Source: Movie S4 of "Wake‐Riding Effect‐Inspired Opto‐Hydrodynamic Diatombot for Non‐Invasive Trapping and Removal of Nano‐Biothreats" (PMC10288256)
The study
The authors use a scanning 1064 nm optical tweezers system to rotate and steer a single cell of the diatom Phaeodactylum tricornutum (three-armed form, immotile by itself, arms about 7.9 µm long). They test what this light-driven diatom does to small particles and microbes in the surrounding fluid.

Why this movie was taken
It is the test with living bacteria. Two panels, each a disc-shaped PDMS microchamber with a side channel: left, rod-shaped Escherichia coli; right, spherical Staphylococcus aureus. No mammalian cells are mentioned for this test. Transmitted-light greyscale imaging, no fluorescent marker. Yellow arrowheads were added afterwards, frame by frame, at positions the authors assigned to bacteria, which are hard to see; they are not signal. The diatom is not labelled in the first or last frame. The trap scans in a ring (stated settings: 50 mW, 8 kHz, 10 µm radius) and can be moved or switched off. Camera recording at 60 frames per second; real duration of the edited movie not stated. Scale bars 10 µm.

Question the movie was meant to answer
How does a laser-driven diatom affect the positions of bacteria in the chamber, and does this differ between the two species?

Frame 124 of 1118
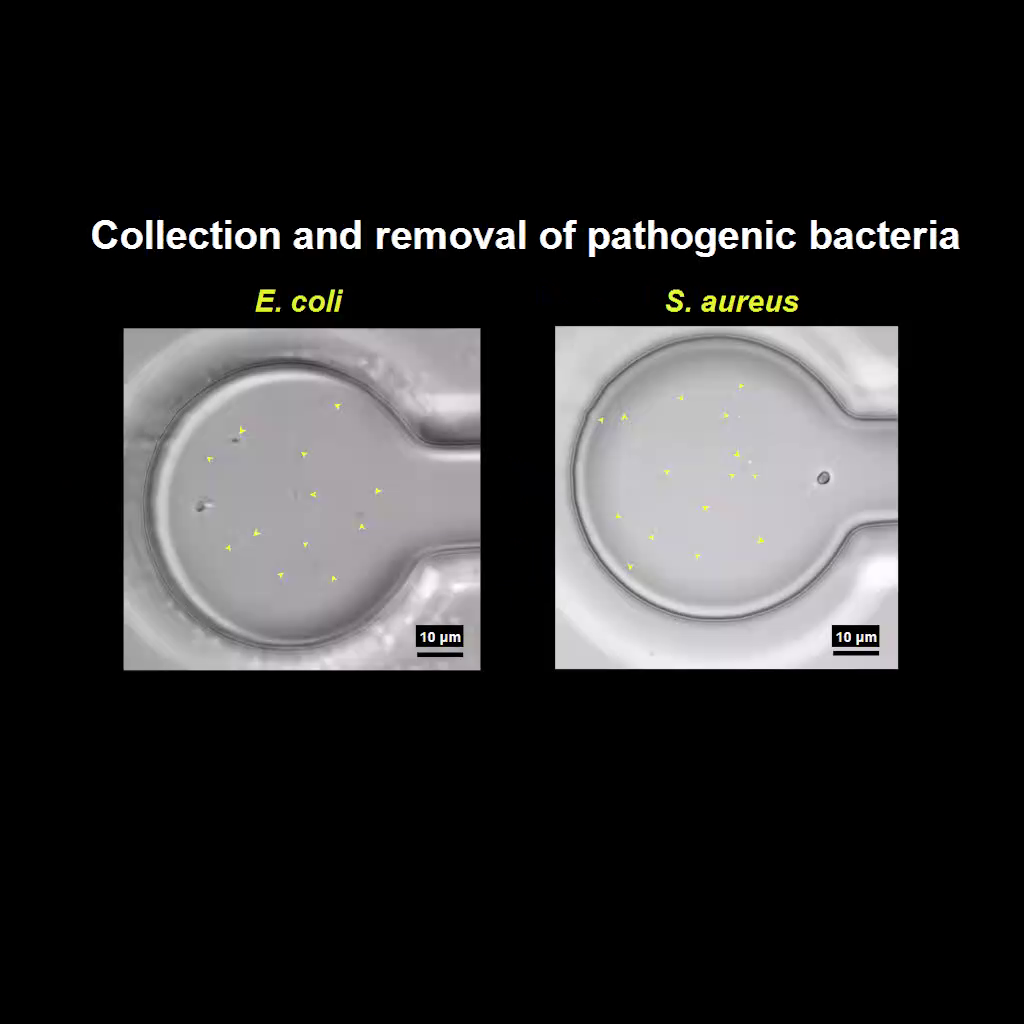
Each microchamber, about 60 µm across, holds free bacteria in fluid that can be stirred by a *Phaeodactylum tricornutum* cell. This three-armed diatom cannot swim in this form. Its arms refract light more strongly than water, so a 1064 nm trap can hold it and carry it round a ring: in the authors' separate control movie it circles at about 10 µm radius while its body keeps one heading. Its energy comes from the laser. At this scale viscosity dominates: a moving cell drags fluid with it, and that flow essentially stops when the drive stops.

The experiment asks whether this flow gathers and moves *E. coli*, micrometre-scale rods that may swim with flagella, and *S. aureus*, cocci about 1 µm wide that lack flagella and mostly drift by Brownian motion. The laser could also pull bacteria directly, so flow is not the only possible cause.

At this point the bacteria are dispersed: the authors mark twelve *E. coli* and fifteen *S. aureus* with no common cluster. A few rods can be made out in the *E. coli* chamber, but most bacteria are barely visible. No flat three-armed silhouette is evident; the compact body at the *S. aureus* channel mouth and the one near the far wall of the *E. coli* chamber are the best candidates for diatoms held upright, with their arms foreshortened. A single frame cannot show whether anything is moving; this is the scattered baseline.

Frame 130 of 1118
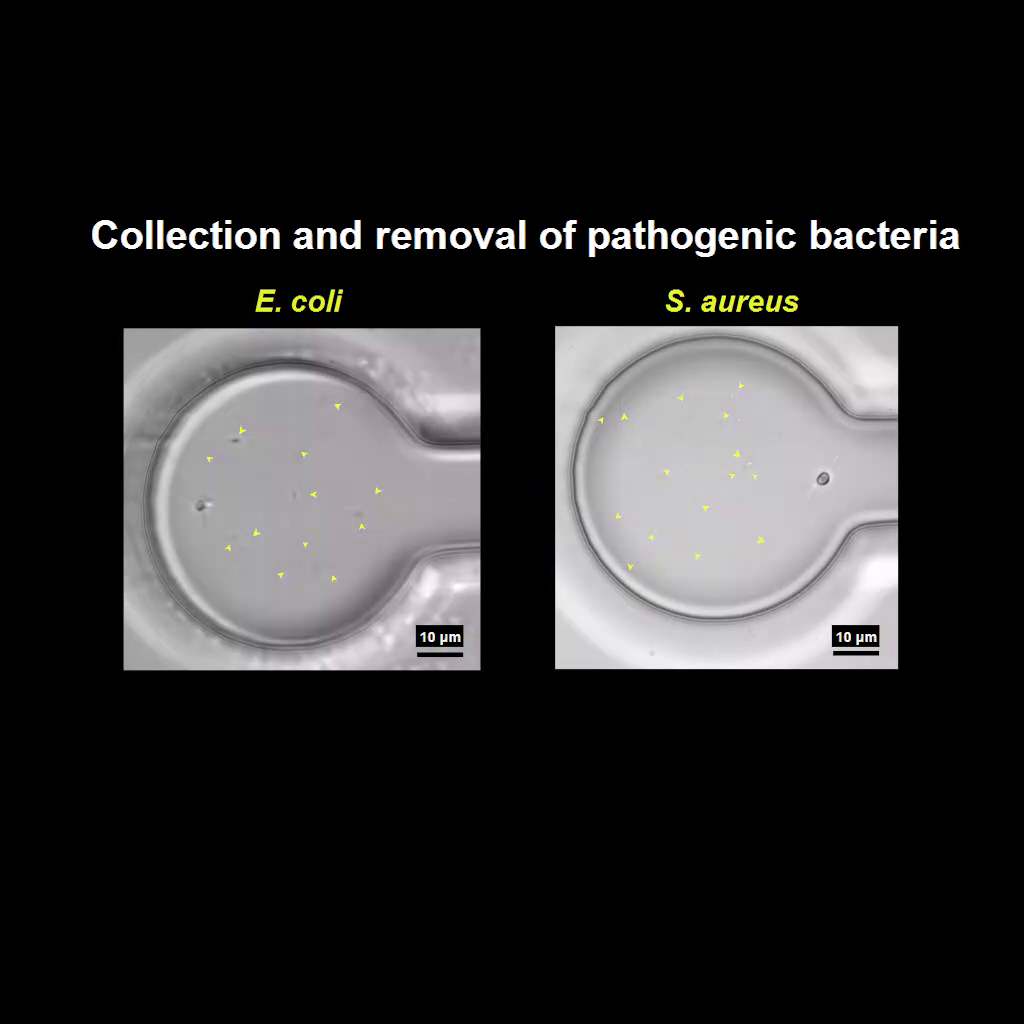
Neither bacterial population is visibly redistributed, and nothing suggests that stirring has begun. The visible *E. coli*-chamber bodies and the *S. aureus* near mid-chamber hold their places, apart from flickering contrast. The marks also stay put, but the authors placed them, so they are not independent evidence. Six frames would be about 0.1 s at the recording rate, if playback is unedited. Diffusion would move a 1 µm coccus only about 0.4 µm in that time, so this stillness cannot exclude Brownian motion, slow flow or weak swimming. The clip may also be slowed or held here.

The compact body at the *S. aureus* channel mouth shows faint, thin extensions on opposite sides, reaching roughly 5 µm. These are probably diatom arms, with the cell tilted or partly out of focus, which strengthens it as the candidate rotor. No third arm is clear, and the body hardly moves and does not turn, so its identity remains open.

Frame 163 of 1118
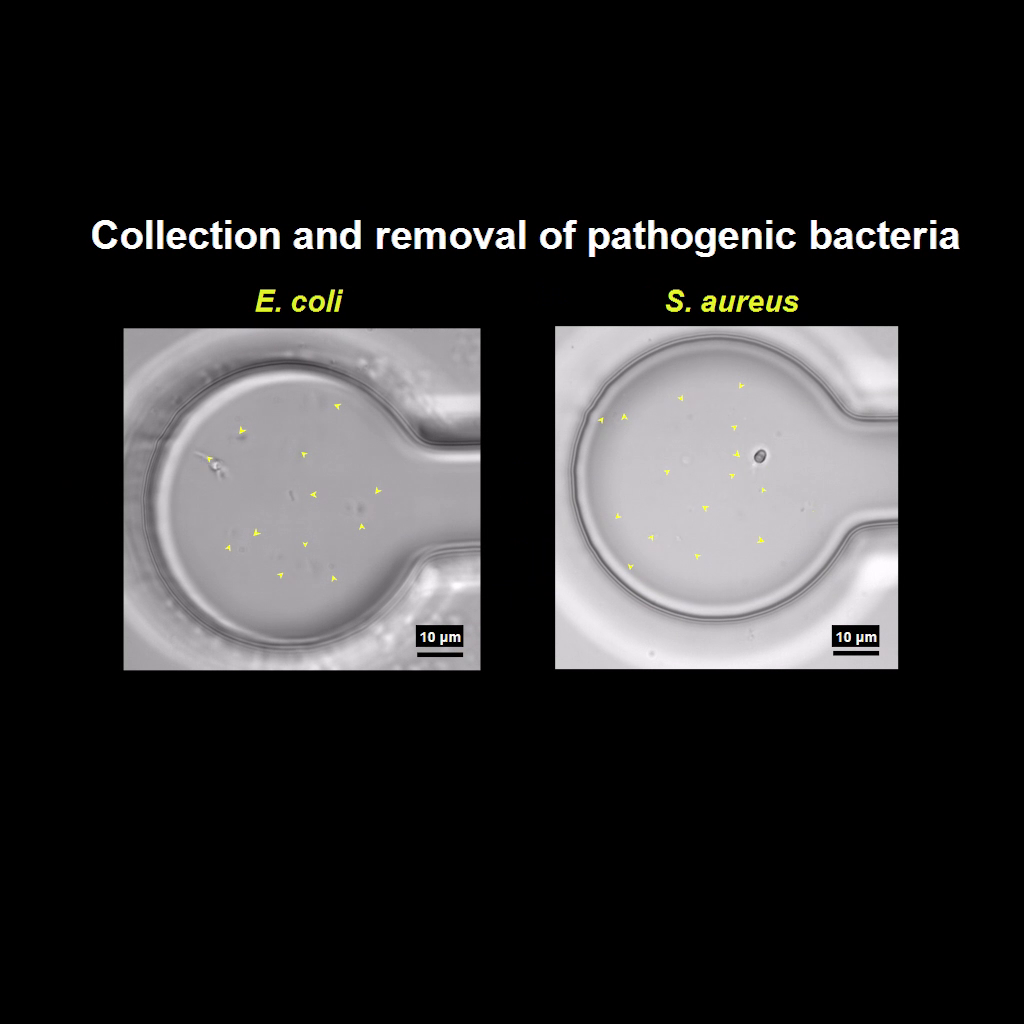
In both chambers the laser begins to drive the diatom, before any gathering of bacteria. The *E. coli*-chamber body near the far wall, which slowly shows a thin arm of about 8 µm and shorter ones opposite, holds still until the last few frames and then moves about 9–10 µm in a counterclockwise curve (as viewed). The *S. aureus* body first drifts about 4 µm along the channel mouth while its arms swing by roughly 30°, then is carried to mid-chamber, about 16 µm away.

Arms of this length that move with the body make both probable *P. tricornutum*. Since the cell cannot swim, the trap is the likeliest cause of the large shifts, though starting together in two separate recordings suggests editing or a speed change, so I would not calculate a velocity.

Before the drive starts, a rod resolved in the middle of the *E. coli* chamber pivots but shifts only about 1 µm, which shows how little an undriven cell travels here. Two *S. aureus* marks move by about 3–4 µm, which Brownian motion or weak flow could explain; both populations remain dispersed.

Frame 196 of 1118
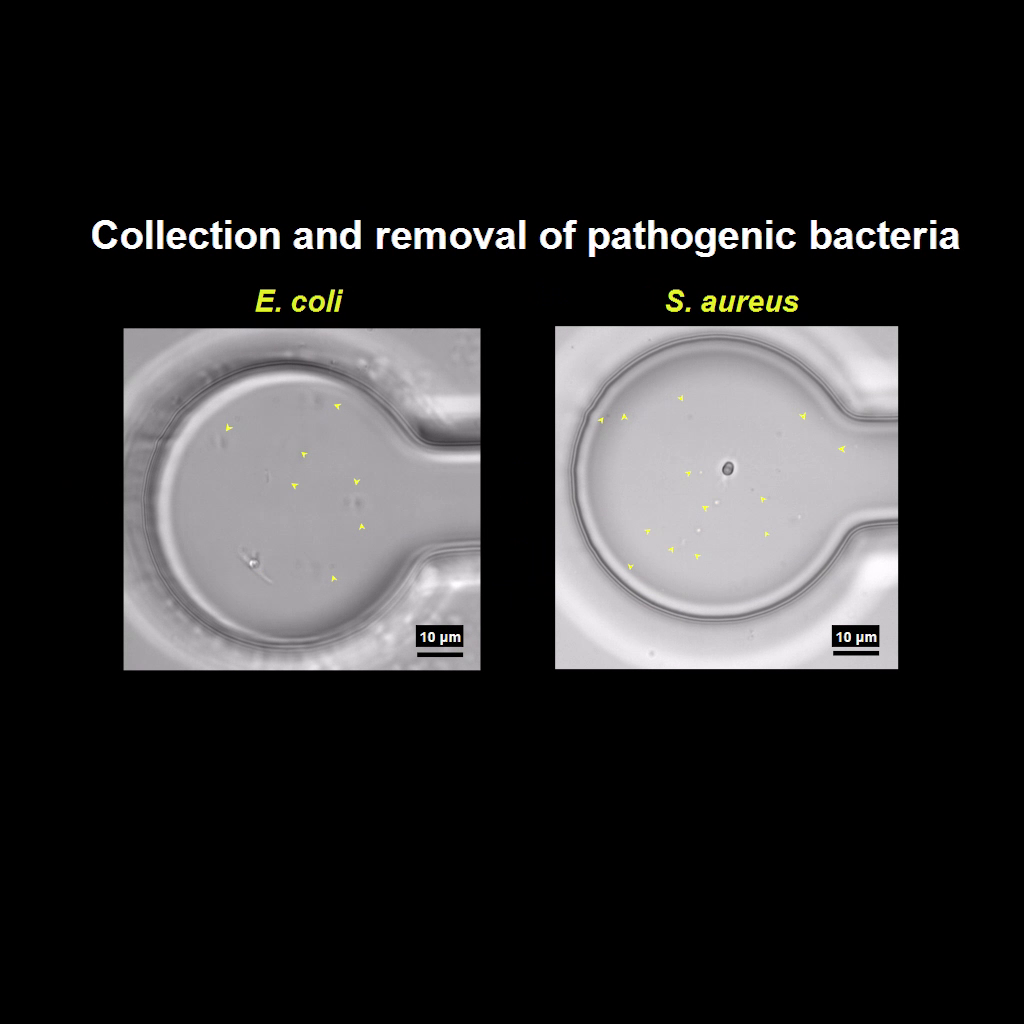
Both diatoms are now orbiting rotors. The trap carries each one round counterclockwise loops (as viewed), about 12 file frames per loop and roughly 8 µm in radius for *S. aureus*, 6–7 µm for *E. coli*; the apparent trips back and forth are passes of this orbit, while the loop's centre is moved through the suspension.

Marked *E. coli* fall from twelve to seven, and each of the five marks vanishes when the diatom is within about 6 µm, which fits capture by local flow or by the trap. One mid-chamber rod is resolved well enough to follow without its mark: after barely moving before the drive, it shifts about 6 µm in the same counterclockwise sense while the diatom stays 9 µm or more away. Circulating flow explains that better than pull from the trapped cell.

In the *S. aureus* chamber, a coccus mark appears beside the diatom at the channel mouth and remains after it leaves; two marks end near the mouth, and the total falls from fifteen to thirteen without a clear close visit for the losses. Their directions are mixed.

The *E. coli* diatom's long arm changes heading in a few steps and holds in between, so the cell is orbiting without spinning continuously in the plane. Playback is probably accelerated.

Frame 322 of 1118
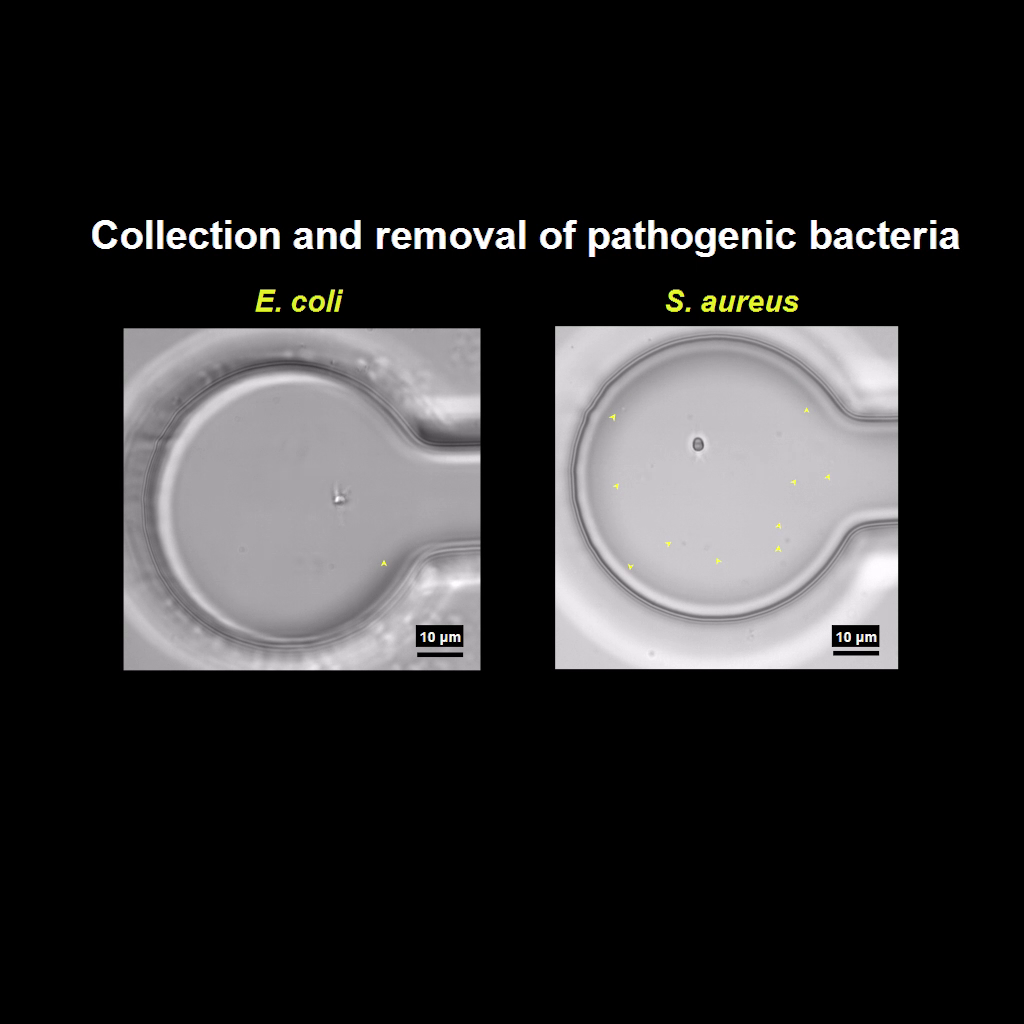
The circling *E. coli* diatom collects rods, and one capture is visible. A resolved rod is first swept along a counterclockwise arc while the diatom stays about 9 µm or more away. After an abrupt jump in positions, probably a cut, a rod lies near the tip of the diatom's long arm. It then travels half a turn counterclockwise around the cell, spiralling from about 7 to 3 µm from the core, and merges with its outline. The long arm keeps its heading meanwhile, so the rod circles the cell rather than being swung round on the arm. Viscous flow around the moving diatom could do this, although trap pull at close range could help draw it in.

Marked rods fall from seven to one, usually vanishing as the diatom passes within about 7 µm; the rod by the lower channel corner, with no close visit, remains.

*S. aureus* changes less, from thirteen marks to ten, over about ten counterclockwise loops whose centre moves toward the upper far side. Most mark shifts (39 of 45) have the same sense, and one runs along the upper wall in steps as the diatom moves that way, so these cocci are stirred more than removed. A mark by the lower wall stays in place; it may lie in slow flow or be stuck. The species gap may reflect the route or the diatom's posture.

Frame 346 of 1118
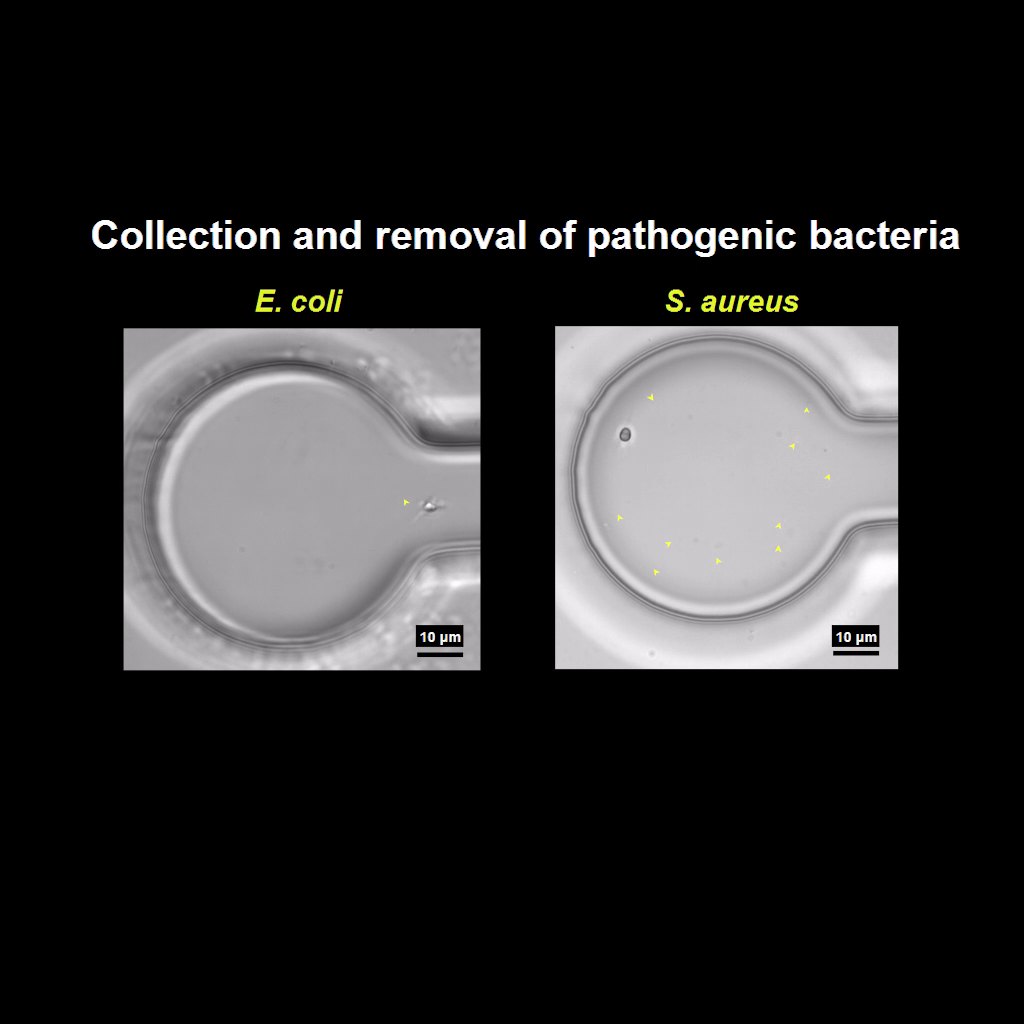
The last marked *E. coli* now appears to be collected: its mark keeps still until the circling diatom comes within about 4 µm, then shifts in two steps, about 14 µm in all, to the channel mouth. That timing favours capture by the diatom's flow or the trap over free swimming. The mark then stays put while the diatom runs nearly a full counterclockwise loop (as viewed) around it, so the rod is not simply stuck to the diatom.

*S. aureus* is rearranged but not removed, with ten marks before and after. The diatom loops on the side opposite the channel, and two marks shift by about 7–10 µm net as it comes within 5 µm of their old places. Two others, on the channel side and by the lower wall, move 6–8 µm with the diatom far away, both counterclockwise around the chamber, which fits circulation reaching across it. The mark by the lower wall had stayed in place until now, so that coccus was in slow flow rather than stuck. The diatom's compact outline probably reflects an end-on posture.

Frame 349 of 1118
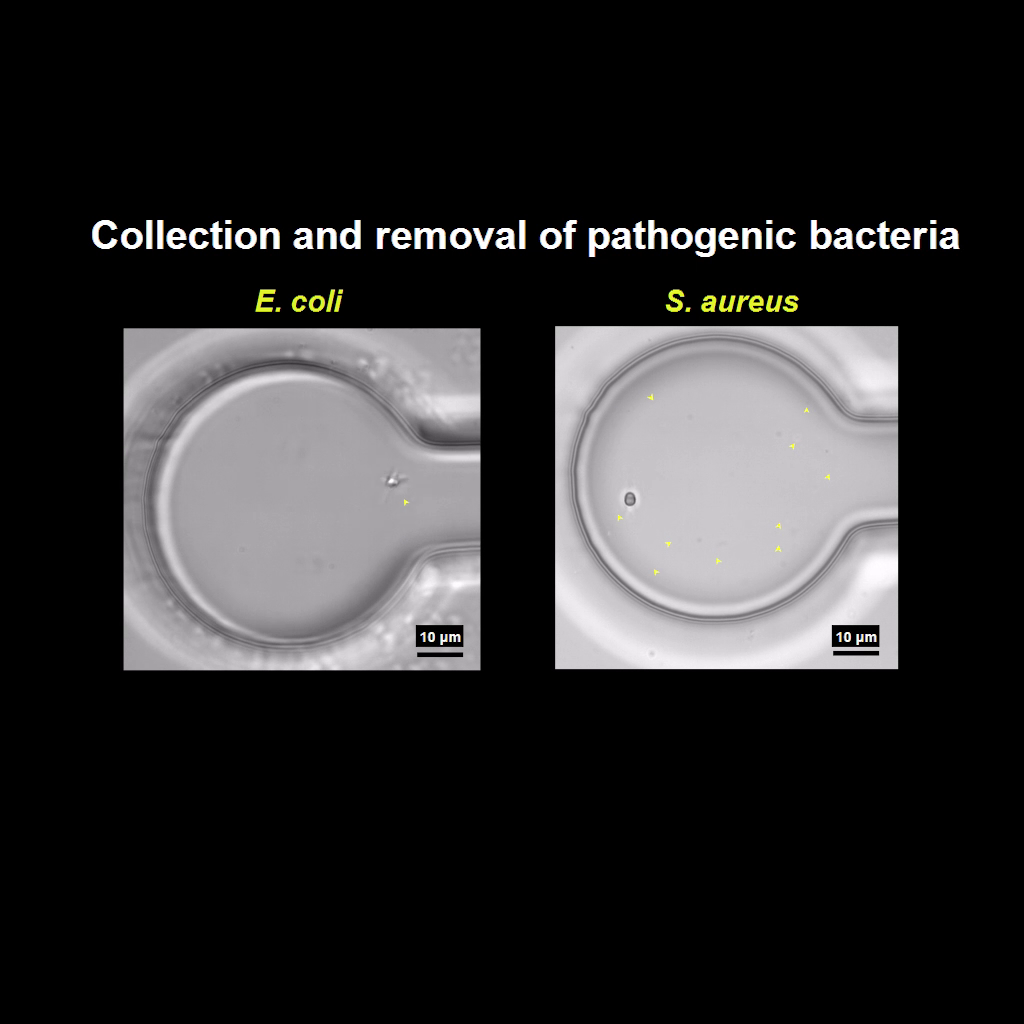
The *E. coli* diatom continues its counterclockwise loop (as viewed) around the last marked rod, which sits near the centre of the circuit and has not visibly been exported. The diatom leaves the channel and arcs about 11 µm back to the chamber side of the mark, staying 5–6 µm from it throughout. The mark does not follow, as expected for a cell near the middle of a small vortex, although marks may lag behind the cells. At moments three arms radiate from its core, strengthening the *P. tricornutum* identification. The long arm only rocks in heading, so the changing outline is probably tilt rather than spin.

The *S. aureus* diatom is carried about 16 µm along the far side as part of its own loop and comes within 5 µm of a marked coccus. All ten marks hold still, so this pass yields no evidence of capture.

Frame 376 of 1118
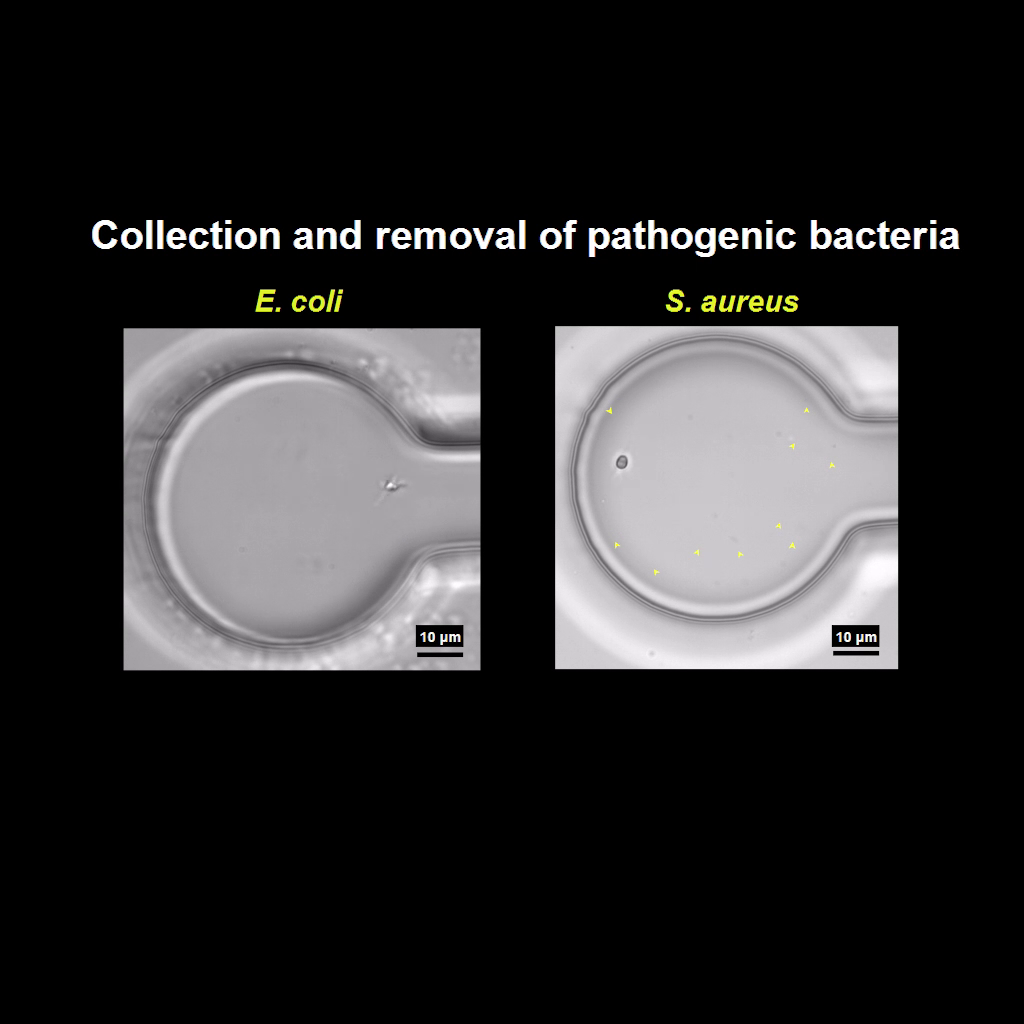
The *E. coli* diatom works as an orbiting stirrer. It completes two similar counterclockwise loops (as viewed) at the channel mouth, each about 12–13 frames long, with its arms still splayed and its long arm keeping nearly the same heading. The last rod's mark sat near the centre of that loop before disappearing during the first circuit, so the rod may have been held in a small vortex and then taken up. No marked *E. coli* remain, but none is visibly carried up the channel, so export is still inferred.

The *S. aureus* diatom also travels in loops that wander along the chamber side opposite the channel. Six of ten cocci marks shift by about 3–9 µm, all in the diatom's sense of turning, including some far from it. That pattern favours circulating flow over direct laser pull or Brownian motion. All ten remain, and none moves in the second half although the diatom keeps circling, so either coupling is weak or the marks are updated only intermittently.

